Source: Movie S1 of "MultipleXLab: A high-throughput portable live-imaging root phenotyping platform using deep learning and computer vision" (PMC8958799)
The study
The authors build a low-cost, portable imaging system from a consumer digital camera, macro lens and motorised rail, and test it on plant organs, roots and small animals. A larger version images many plates of seedlings.

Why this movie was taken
It belongs to the tests of the single-plate setup on living specimens, here Arabidopsis thaliana flowers and small insects on the plant. The setup uses a Canon 5DSr camera with a 1-5x macro lens, and a 2x teleconverter can be added. The images appear to be ordinary colour images; no fluorescent marker or stain is mentioned. Plant genotype, treatment, exact magnification, frame interval and playback speed are not stated for this movie. The first frame is a single view of a flower against black, with a 0.25 mm scale bar; no clock is visible in the supplied frames. Depth of field is shallow at high magnification. The last usable frame is almost black. Whether there are several shots is not stated.

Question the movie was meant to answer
Can small insects be seen on the plant with this setup, and if so, where are they and what do they do?

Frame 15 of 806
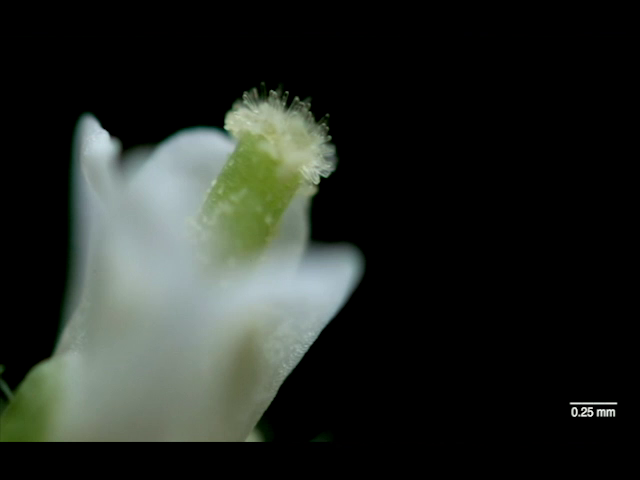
The subject is an opening Arabidopsis flower, an organ built for self-pollination that also offers small insects shelter and food. A green sepal at the base and white petals enclose the reproductive organs. The green pistil, which houses the ovules, rises above the petals and ends in a stigma crowned with elongated papilla cells. In Arabidopsis generally, these cells capture pollen, hydrate it and let its tubes grow toward the ovules, while the stamens normally lengthen to bring their anthers up to the stigma.

The papillae are spread and turgid-looking, so the stigma is probably receptive. No anther stands beside it; a blurred brownish-yellow patch deeper among the petals may be one seen through the tissue. The stamens may not have elongated yet, or the pistil may have outgrown them. Pale specks about 25–30 µm across on the ovary wall fit the size of pollen, though their identity is uncertain. If they are pollen, at least one anther has already opened, or an animal has carried grains here.

No insect is recognisable yet, but the overlapping petals could hide one. The movie will test whether small insects can be seen here, and whether they stay sheltered, feed or cross the reproductive surfaces, where they might move pollen.

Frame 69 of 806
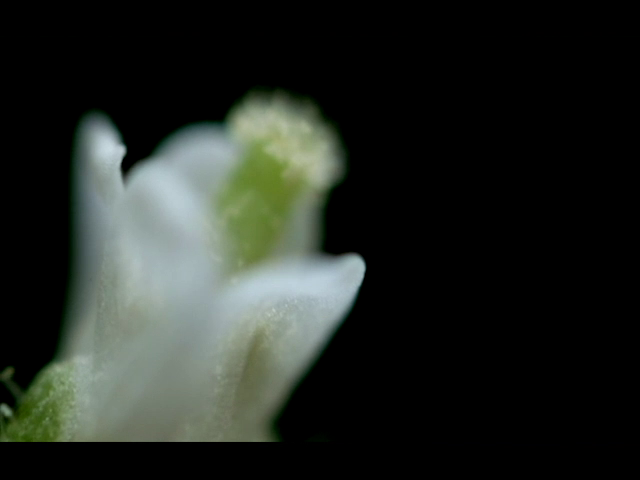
The flower itself does not visibly grow, open or bend over this interval. The plane of focus sweeps from the pistil to the nearer petals and sepal, so the softening of the stigma is optical, not papillae collapsing.

During the sweep, the stigma's near face showed densely packed papillae with rounded, glistening tips, which supports intact, turgid cells. The specks on the ovary wall resolved into separate grains and short, irregular clumps that kept their arrangement while sharp. Arabidopsis pollen is sticky and often clumps this way, so self-pollen shed from an opened anther is now the likelier reading, though grain surfaces are unresolved. Their stillness gives no sign that they are tiny animals.

The nearer petal now shows a finely beaded surface, probably its epidermal cells, with coarser pale grains at the top of the brownish patch. That could be a dehisced anther behind the thin petal, but a stain or damaged tissue remains possible. No insect is recognisable on the exposed surfaces.

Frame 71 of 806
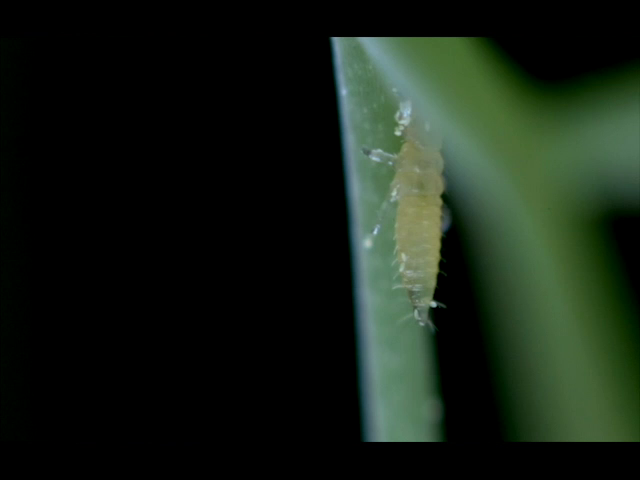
A small insect is now clearly resolved on a green plant organ, probably a stem or narrow leaf. The view has cut to a new shot, so this is not the flower changing or an animal crawling out of it. Its slender, yellowish, wingless body, short translucent legs and tapering, bristled abdomen fit a thrips larva, though the species and instar cannot be told.

The legs arise from the upper body, so the head end points into the narrow gap beside an overlapping, out-of-focus green organ, which hides most of it. Thrips generally seek such tight contact, which shelters them and slows water loss. They also feed by piercing epidermal and mesophyll cells and sucking out the contents. This larva could be feeding or merely resting, since its mouthparts are hidden and one view shows no movement. The pale flecks on the plant surface nearby are too indistinct to call feeding scars.

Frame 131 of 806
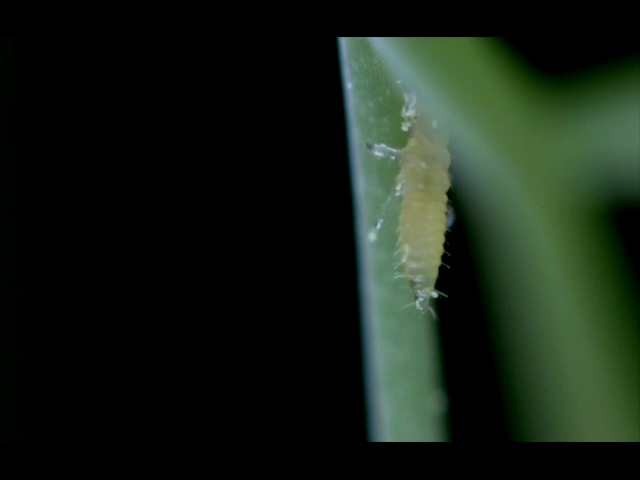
The thrips larva is alive and holding its place, with only its abdomen visibly working. For the first half it is nearly still; then the rear segments draw toward the thorax in a brief, uneven pull, and partly let out again before the end. At the peak the abdominal tip has come forward by about a twentieth of the visible body length relative to the planted feet, the segment edges look more scalloped, and the side and terminal bristles spread. The small shift that the plant and feet share is not walking.

This pull and release is probably longitudinal muscle telescoping the soft segments against fluid pressure in the body cavity, which pushes them back when the muscle relaxes. Some tilting or rolling of the abdomen could add to it. In thrips generally, an inflatable adhesive pad at each foot holds the insect to smooth plant surfaces; the pads are not resolved here.

A braced stance with the head still tucked into the gap fits feeding, but also resting in shelter. The abdominal motion could be a posture adjustment or linked to gut emptying, though no droplet is seen being released. Without visible mouthparts or new damage, feeding remains unproven.

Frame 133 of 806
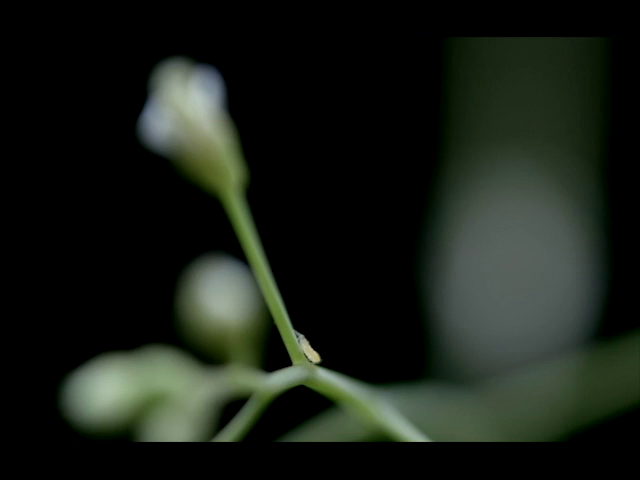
A small yellowish insect is sheltering low on a flower stalk, close to where it joins other green stalks, with a flower above and buds nearby. The movie has cut to a wider view, so the larva has not moved here from its earlier perch. The pale, elongated body is about twice as long as the stalk is wide, or a little under a millimetre if the stalk has a typical Arabidopsis width. That fits a thrips larva, perhaps even the same one, although bristles and segments are unresolved.

It lies along the stalk, with a narrow greyish end toward the flower that may be the head and legs. Forks suit thrips in general: they offer contact on several sides, humid still air and young, thin-walled tissue to pierce. This individual is outside the flower and not touching anthers or stigma, so it is not moving pollen here. Walking or feeding cannot yet be judged.

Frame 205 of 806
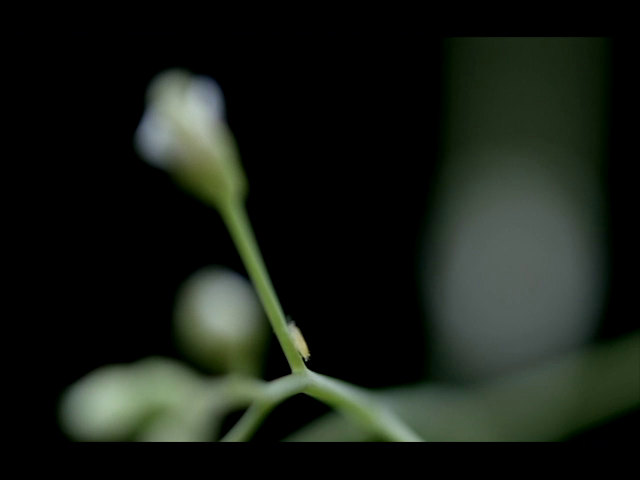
The insect is alive and creeping up the flower stalk, grey end first, which supports that end being the head and legs. It gains roughly a quarter to a third of a body length on the fork, a real advance because the plant's own slight drift is shared by stalk and fork. The front reaches upward first while the rear stays near the fork, so the body looks longer and straighter. The rear clearly leaves the junction only near the end.

The legs probably pull the thorax forward while the soft abdomen stretches, then longitudinal muscles draw the rear segments up. Individual steps are unresolved, and some of the apparent lengthening could come from the body turning.

Such a short, slow move looks more like searching or shifting to a new feeding spot than escape. It heads toward the flower, where thrips in general find pollen and shelter, but it remains low on the stalk, with no visible feeding.

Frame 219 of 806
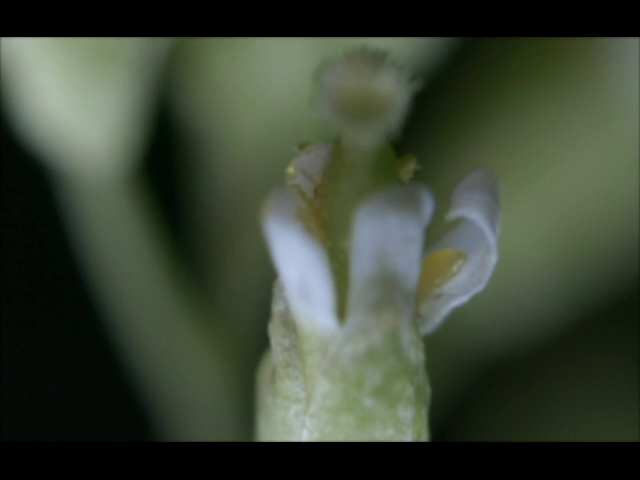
Before the view changes, the insect climbs further up the flower stalk: its rear end now stands about half a body length above the fork, up from about a quarter. The plant jumps to a slightly larger scale within this stretch, but an enlargement of roughly a tenth cannot explain the widened gap, so the animal itself has moved. Filmed time is probably missing at that jump, so its speed cannot be judged. This strengthens the reading of directed walking, though it does not reach the flower.

The movie then dissolves to another flower, where a smooth, glossy amber body lies in the hollow of a curled petal. It is probably another thrips larva, since an opened anther would look grainier, but no legs, head or movement are visible. A folded petal gives such an insect contact on several sides, and shed pollen nearby would be food.

The stigma stands well above ragged brownish structures with yellow edges, probably spent anthers, so this pistil seems to have outgrown its stamens. Silvery mottling on the green sepals fits thrips feeding, which leaves emptied, air-filled cells, but ageing or surface reflection could also produce it.

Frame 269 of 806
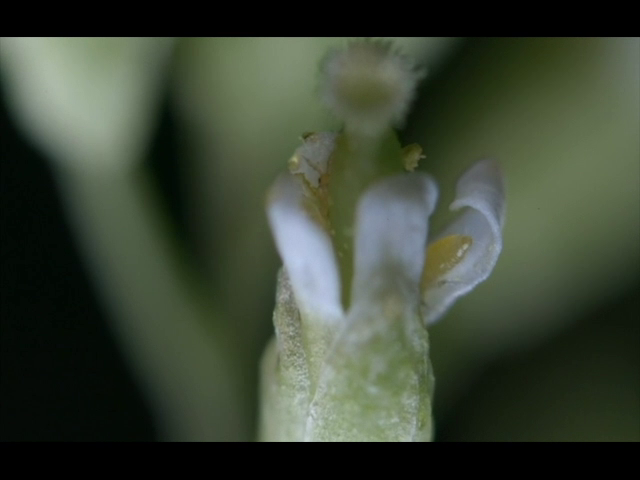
The amber body stays wedged in the petal's hollow and shifts once, in one small hitch about halfway through the interval. It rises by a few per cent to about a tenth of its visible length toward the petal's curled tip, lifting its row of glints away from a dark line on the petal below, and then holds the new position. Its pointed end gains nothing toward the petal's side rim, so it is not crawling out. The petals' shared drift does not account for the lift, although the body could partly have rolled. A sudden movement of its own supports the reading of a living larva, probably flexing or re-bracing its soft abdomen. No legs, head or segments are clear, so feeding cannot be judged.

Petals, pistil and stigma do not grow or bend. The silvery patches on the side sepal now resolve into fine stippling, which fits many small groups of emptied cells, as thrips feeding leaves, but also drying epidermis. Small yellowish grains on the ovary near the brown, withered stamen remains are probably shed pollen, a food source close to the insect's shelter.

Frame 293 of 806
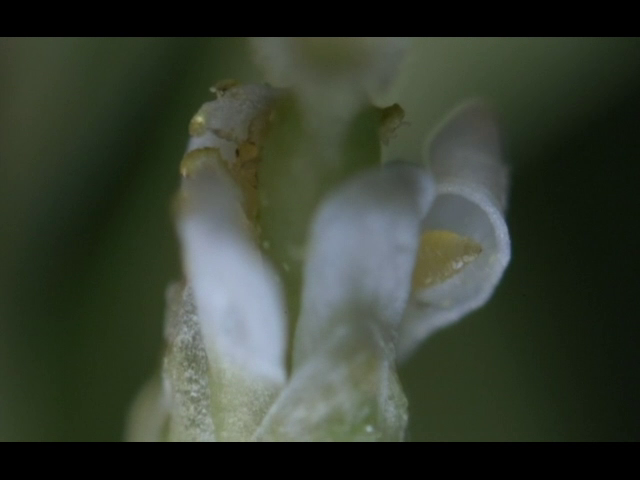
The amber insect is resting or braced in the petal's hollow. The movie has cut to a closer, slightly different view of the same flower, so its changed outline is not movement. Within this view its tip, the glints along its flank and the petal rim keep their spacing, and only the whole flower sways slightly.

The exposed part tapers to a point near the rim, with small bright beads along one edge. That fits the soft, segmented abdomen of a thrips larva, so the head probably lies deeper, hidden by the neighbouring petal, as in the first larva. If so, the small lift noted earlier may have been the abdomen flexing on hidden, planted legs. The petal curls almost into a tube around it, probably holding humid air and giving contact on several sides. Hidden mouthparts leave feeding undecided.

The ragged pale sheets with yellow-brown edges beside the pistil, earlier called spent anthers, may include withering petal tips, which would fit an ageing flower.

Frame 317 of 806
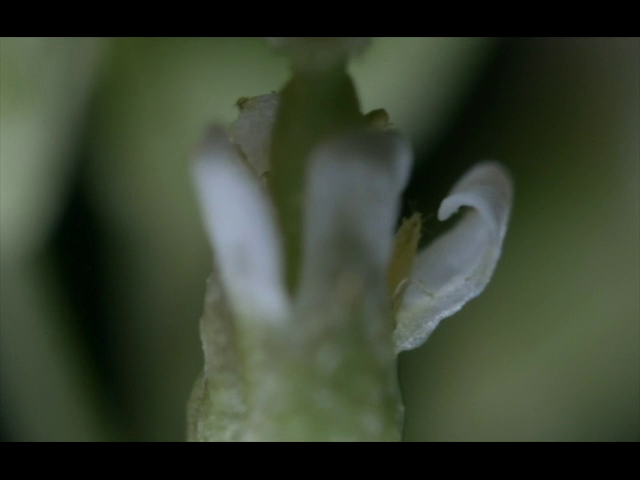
The amber insect is still lodged between two petals, and its exposed end now shows a ragged tip with fine bristles projecting toward the curled petal. That strengthens the reading of a thrips larva over an anther, since terminal bristles mark the abdomen of such larvae, although short legs at that end cannot be excluded. The movie has cut to another view of the same flower, and the focus then moves, so the body's more upright, narrower outline and the gap beside the petal do not prove it moved. If the tip is the abdomen, the head is down in the crevice toward the petal base, sheltered and near soft tissue, but feeding stays unseen.

The stigma's papillae remain spread and intact, with one brown speck among them of unknown origin. The near sepal carries pointed, unbranched trichomes, as Arabidopsis sepals usually do. Such hairs can hinder small insects in general, but this larva is not near them.

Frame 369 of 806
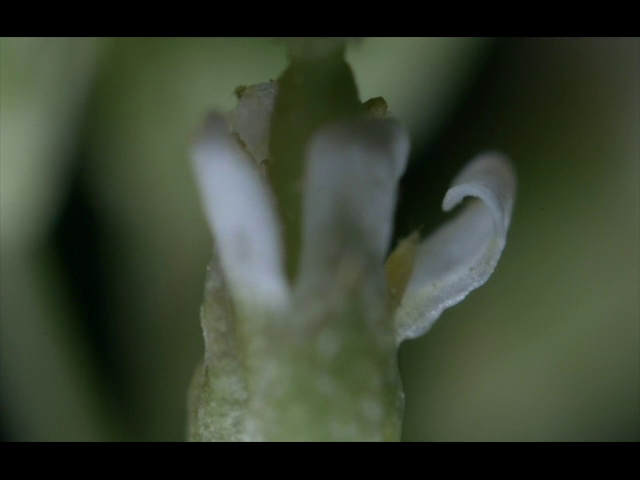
The insect pulls itself deeper into the crevice, head first, and then holds still. At its lower end a thin, bent, jointed appendage, probably a leg, first reaches sideways across the curled petal with its tip planted, then lifts and swings down toward the petal base. Soon afterwards the bristled tip drops by roughly a quarter of the exposed body length against the unmoving petal curl, and the appendage is largely lost from view. Legs below and bristles above make the upper end the abdomen, largely settling the doubt about which end was exposed, though an antenna cannot be ruled out for the appendage.

The leg stroke probably pulls the thorax down while the abdominal muscles draw the rear segments after it. The exposed body ends up about a third shorter, and broader, which fits such telescoping, although some rolling could add to it. Afterwards the abdomen only tilts slightly. Moving toward the petal base gains tighter shelter and access to soft tissue, perhaps nectar, but the mouthparts stay hidden, so feeding is unproven. The flower itself does not change.

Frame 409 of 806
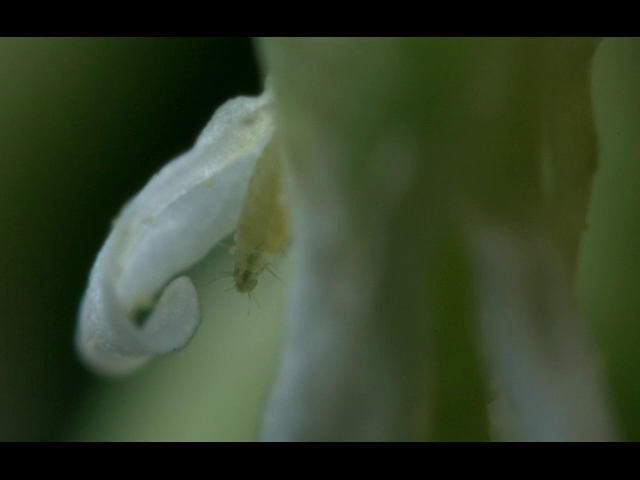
The larva keeps its place, head and thorax hidden toward the petal base and only its abdomen exposed. The movie has cut to a closer view, apparently of the same flower turned upside down, so the body's new direction is not a turn by the animal. The narrowed, darker last segments now stand out with long, stiff bristles around them, confirming a thrips-like larval abdomen and supporting the head-in reading.

Measured against the petal curl, the abdominal tip swings toward it by only a few per cent of the exposed length, then holds. The segment muscles probably flex the free abdomen slightly while the hidden legs hold on; no step or withdrawal is visible. The bristles probably sense touch from the narrow space around the body.

A more orange patch along one flank could be gut contents or fat body seen through thin cuticle. Its changing strength does not establish gut movement. No droplet or fresh damage appears, so feeding and resting both remain possible. The petal keeps its curl.

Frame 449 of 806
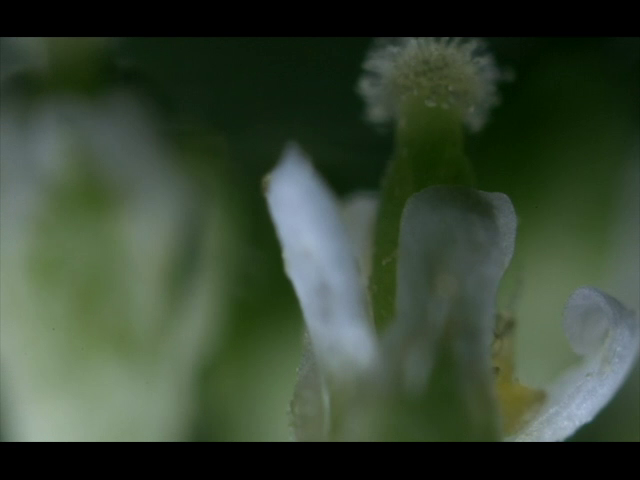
The larva stands almost motionless, its abdomen straight and free between two petals and its head hidden below. The movie has returned to a wider, upright view, so the animal's reversed direction is not a turn. While it holds still, the slender tapering body reaches about as high as the petal curl, with rows of fine glints along its flank.

The last frame shows a different moment. The whole plant has jumped rigidly, so this is a cut and the change of posture was not filmed. Now a dark-eyed head with a faint, blurred antenna lies upright against the neighbouring petal, with folded legs below it, while the yellow abdomen bends sideways toward the curled petal. If this is the same larva, it has turned end for end in the crevice during the missing time, which its soft trunk would allow if the longitudinal muscles contract mainly on one side. A second larva of the same kind cannot be excluded.

The papillae stay spread, with pale grains, possibly pollen, along the stigma's lower edge. The larva remains well below them, so it is not pollinating here.

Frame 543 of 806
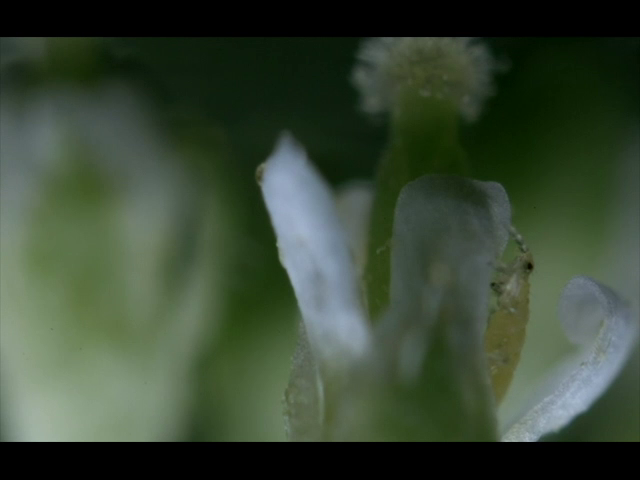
The larva is head-up and exploring the neighbouring petal's edge. It climbs first, with the bent abdomen straightening behind the thorax, until its antennae reach the petal's shoulder. It then backs down slightly while one banded, segmented antenna points upward and the other sideways. Next it rolls its back outward, sets a jointed foreleg on the petal edge and doubles over, head tucked toward the petal and back humped, before rising again with an antenna against the rim and forelegs on the petal edge.

The dark eye, paired antennae and wingless body strongly support a thrips larva. Its legs probably hold the petal while trunk muscles bend and extend the fluid-filled body. In insects generally, antennae carry touch and odour sensors, so this repeated reaching fits searching for a foothold, shelter or food. The tuck could be probing with the mouthparts, grooming or repositioning. Probing thrips typically nod the head as they thrust the stylets in (PMC4717623), and neither repeated nodding nor piercing is visible here. The larva remains below the stigma, whose papillae stay spread.

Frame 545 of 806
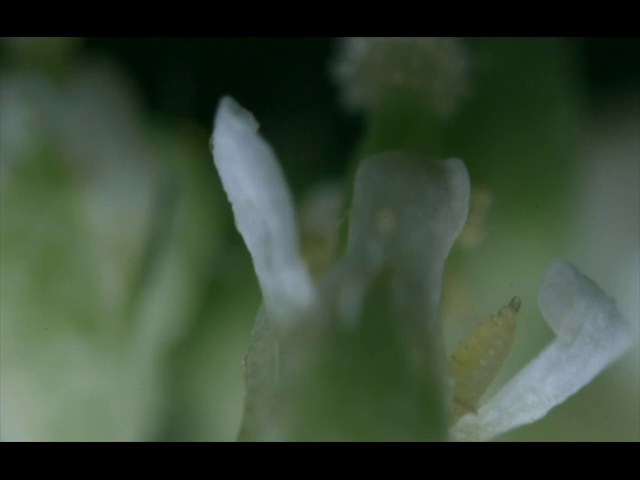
The larva, or another like it, is now head-down between the same two petals, with its head and thorax hidden toward the curled petal's base and its abdomen raised free. The movie has cut to a shifted view of the flower, so the reversal was not filmed. The animal may have turned around in the missing time, or the shots may be out of order.

The amber abdomen shows clear segment folds and rows of small pale dots, probably bristle bases or glints. It narrows to a dark, bristle-tipped end, probably hardened last segments. Because this end is dark too, darkness alone cannot separate head from tail, so the head-up reading in the last shot rests on the eye and antennae.

Returning to this posture suggests that the petal base is a favoured spot, offering shelter and soft tissue. Two blurred yellowish bodies lie beyond the front petal. The upper one is probably an anther, and so pollen, within reach; the lower one could be another anther or a second insect. The mouthparts are hidden, so feeding remains unproven.

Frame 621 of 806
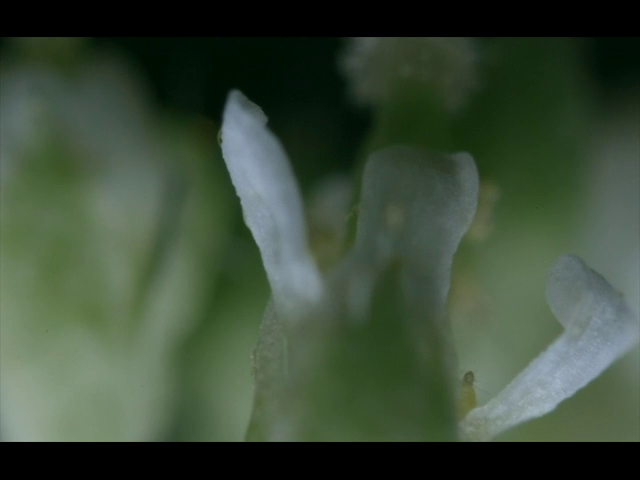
The larva crawls head-first toward the flower's base until little more than its abdominal tip shows. After a brief hold, the abdomen sinks most quickly and swings upright, away from the curled petal, then continues down, slows and almost stops. Only about a third of the initially exposed length remains, while petals and sepal share just a slight drift, so the animal itself moved.

The hidden legs probably pull the thorax inward while trunk muscles draw the soft segments after it. Telescoping could contribute, but the broad middle segments disappear behind the green organ, probably a sepal, while the narrow dark tip keeps its form, so the whole body has probably advanced. This supports the head-down reading.

The narrow space offers shelter and soft tissue; Arabidopsis nectar comes mostly from nectaries at the bases of the two short stamens (PMC2720969), but feeding is not visible. The larva moves away from the stigma, making pollen transfer there unlikely now, and deeper hiding would make it easy to miss. Meanwhile the lower blurred yellowish body beyond the front petal stays in place, so it is not part of the moving larva.

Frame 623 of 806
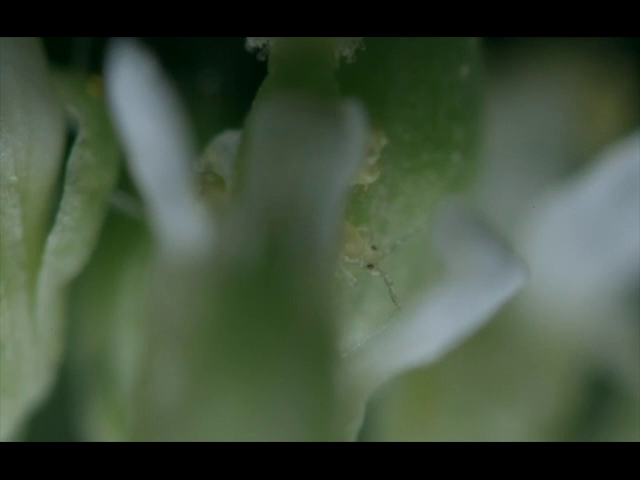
A larva looks out from behind the front petal, near the withered stamen remains, with two small, well-separated dark eyes, a pale head, slender spread antennae and pale legs against a green surface behind it. The movie has cut to a deeper-focused view of the same flower. This head lies where the lower blurred yellowish body stood while the head-down larva's tail was still in view. It is therefore probably a second individual rather than the hidden larva re-emerging, unless the blurred body was something else.

The clearer antenna is about twice as long as the gap between the eyes and looks jointed, and a filled, yellow trunk follows the head. The dark-eyed, banded-antenna larva seen earlier looked much the same, so another thrips larva is the best fit, although the petal hides most of the body and an empty shed skin is possible. The spread antennae suggest sensing of the surroundings, though one view shows no movement.

Shed pollen at the withered anther would be food within reach, but the mouthparts are hidden. The stigma and its papillae lie well above the animal.

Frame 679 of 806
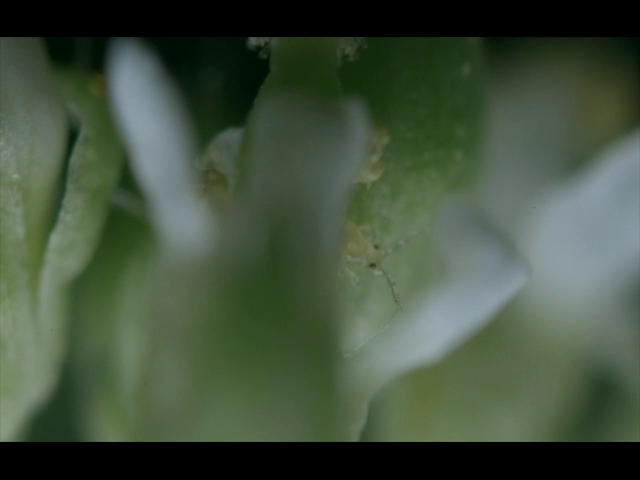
The larva beside the withered stamens holds still, with its head out and both antennae spread. The eyes, antennal tips and petal edge keep their spacing, and only a slight drift is shared by the whole flower. It therefore shows no walking, feeding or antennal sweeping, and its long-held pose fits a resting animal, a dead one or a shed skin. The yellow body behind the head looks filled rather than empty, which leans against a bare skin, but this is weak evidence that it is alive.

The lower antenna now resolves into alternating pale and dark segments, much like the banded antennae of the head-up larva seen earlier. This strengthens the reading of a thrips larva of the same kind, so at least two probably share this flower.

The flower does not visibly change. The insect stays below the stigma, so it is not carrying pollen to it here.

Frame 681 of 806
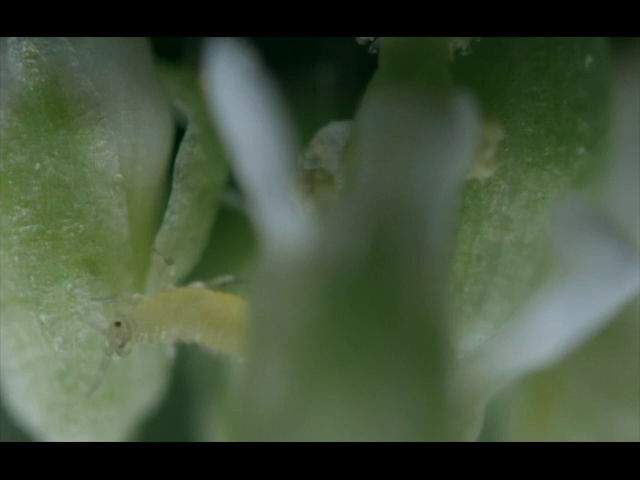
A larva reaches head-first from behind the front flower onto the sepals of what appears to be a neighbouring flower, with its legs braced to the sides. That flower has its own petals, rounded base and a dark gap separating it from the front one, so the larva is bridging two flowers. The movie has cut to a shifted view at nearly the same magnification, so the start of the crossing was not filmed. The perch beside the stamen remains is now empty, and this animal's head, eye and antennae are similar in size and form. The same individual probably walked around behind the front flower, although the larva that hid in the petal crevice is also possible. If it is the perched one, it was neither dead nor a shed skin.

The pale head with a small dark eye leads into a filled, yellow, wingless trunk with segmental folds, best fitting a thrips larva. Spread legs probably support the soft body across the gap, while forward antennae sense the new surface. The sepal's pale mottling could be feeding damage or surface sheen. One view shows neither steps nor feeding.

